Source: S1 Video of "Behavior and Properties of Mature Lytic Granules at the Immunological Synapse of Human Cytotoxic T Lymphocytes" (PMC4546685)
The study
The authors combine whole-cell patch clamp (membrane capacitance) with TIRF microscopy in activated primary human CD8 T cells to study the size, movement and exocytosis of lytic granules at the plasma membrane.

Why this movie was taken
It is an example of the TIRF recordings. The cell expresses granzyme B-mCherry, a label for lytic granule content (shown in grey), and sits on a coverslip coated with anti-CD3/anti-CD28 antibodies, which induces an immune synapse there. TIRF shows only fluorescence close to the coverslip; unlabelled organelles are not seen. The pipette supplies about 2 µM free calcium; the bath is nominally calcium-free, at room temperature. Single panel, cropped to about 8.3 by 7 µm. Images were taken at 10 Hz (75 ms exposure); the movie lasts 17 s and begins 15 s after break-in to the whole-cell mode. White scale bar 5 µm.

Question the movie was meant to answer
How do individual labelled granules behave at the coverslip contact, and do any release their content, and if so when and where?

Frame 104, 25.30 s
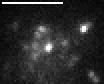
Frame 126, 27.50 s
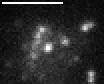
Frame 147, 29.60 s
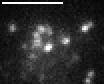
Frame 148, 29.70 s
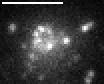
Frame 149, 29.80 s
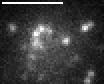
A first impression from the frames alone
A granule that probably released part of its content becomes bright again at the same spot. Seen: this granule rises from 20.1 s, is distinct by 22.3 s, loses about half its signal at 23.9-24.1 s with a weak local cloud, never disappears, and then brightens again from about 25.6 s. By 31-32 s it is one of the brightest spots, within roughly 0.2 µm of its earlier place. The other releases left no bright granule at their sites. Inference: a brief or narrow pore may have let out a fraction of the granzyme B before resealing, and the granule later pressed closer to the membrane. This would be partial release by a lytic granule that stays in place and might fire again. The main alternative is two overlapping granules, one small and fully released, one rising later.

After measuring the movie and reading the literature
Two neighbouring granules probably mimic a half-emptied one
In one event in one cell, a killer-cell granule that seemed to release half its content and then brighten again is better explained as two unresolved neighbours, one of which released while the other stayed, although a single granule with an elongated image is not excluded.

This is one event in one cell, and the tests that would settle it (raw data, the paired capacitance trace, a granule-membrane marker) cannot be run here.

The first reader saw something real. A spot beside the central granule rises, loses about half its brightness at frames 90-92 (amplitude 141 to 74) and later climbs to 193. A weak cloud appears at that moment, about ten standard deviations above quiet frames, centred on the spot and absent from two control regions. Content was therefore almost certainly released here. Retreat, drift or bleaching do not fit.

Did one granule release part of its content and reseal? The reader's own refuting test was two centres or a jump in position. The light that vanished was centred 0.17 µm from the light that stayed. Before release the spot is stretched along that same line (ratio 1.15±0.02); afterwards it is round (0.97±0.04). With equal numbers of parameters, two granules with one left unchanged fit better than one round granule that dims and moves, by 81 chi-square units. In simulations, 57 of 60 true pairs and 0 of 60 round single granules scored above zero. Imitations from real late frames reached at most 62 in 48 tries.

Several results go the other way. A single granule that is elongated before release and round afterwards scores just as high as the data. One short window gave only 18. Free fits before release place the second source about 2 px away from where the remainder is found, and dimmer. With that place held fixed, the first source does not fall to zero. The loss also takes two to three frames, slower than the paper's typical event.

The simplest biology is two granules below the resolution limit: one released, its neighbour stayed, then brightened and drifted about 0.3 µm. Lytic granules are described as nearly perfect spheres of about 300 nm, which makes one elongated granule less likely. That the release was complete, and that the neighbour moved nearer the glass, is inference. At frame 75 a bright granule also remained about 0.4 µm from the light that vanished, so the reader's remark about other releases is wrong for that event.

The paper counts four fusion events here and does not discuss partial release; Fig 2's example vanishes completely and S1 Fig has no bearing. Incomplete fusion is known in NK cells, while a 2023 review says only full fusion had been reported in CTLs. A proven case would be new, but this one is not proven: two granules about 70%, partial release about 18-20%.

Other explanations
(a) Partial release from one granule that stays and shifts (about 20%). FOR: cloud with incomplete loss; a loss over 2-3 frames; NK-cell precedent; an elongated single granule passes the model test equally well. AGAINST: offset of lost light and elongation along the same axis only before the loss; a round granule is rejected in 60 of 60 simulations. Rebrightening is not specific: other spots brighten here without a release.
(b) Full release and a new granule arriving from depth afterwards (about 5%). AGAINST: a spot of about 70 is present without a gap.
(c) Released insoluble content that stays, such as attack particles (about 3%; partial dissipation with persisting puncta in PMC8873490). AGAINST: it would have to brighten 2.6-fold and drift.
(d) Retreat without fusion, or drift, focus or bleaching (about 2%). AGAINST: 10-SD local cloud on the spot; no matching loss in the central or upper-right spots.

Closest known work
Nearest opened: PMC10233144 (review, passages opened): kiss-and-run/kiss-and-stay detected for lytic granules in NK cells, 'while only full fusion was reported in CTL until now'. A proven partial release here would be new for CTLs; that is all that would be left as new, and it is not proven.
PMC3831147 (review, passages opened): NK lytic granules undergo complete and incomplete fusion, citing Liu et al. 2011 (PMC3257049, not readable). Same idea, different cell type.
PMC8873490 (passages opened): multi-core granule fusion with partial dissipation and persisting puncta in CTLs; differs because our remainder brightens and drifts.
PMC4546685 (source, opened): same movie; fusion defined by loss plus cloud; partial release not discussed.
PMC7273742 and PMC7375811 (word search only): no partial-release match.

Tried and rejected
Cloud-to-loss budget: baseline drift after the frame-79 release and clipped pixels make it unusable for full against partial release. Fits before about frame 56 are unstable beside the saturated central body. Offset of lost light alone: not proof, since a single granule moving 1 px gives the same. Model comparison: works against a round single granule (0 of 60 false positives, 57 of 60 synthetic pairs found) but fails to exclude an elongated one. The frame-75 doublet could serve only as a qualitative example: 75 clipped pixels.

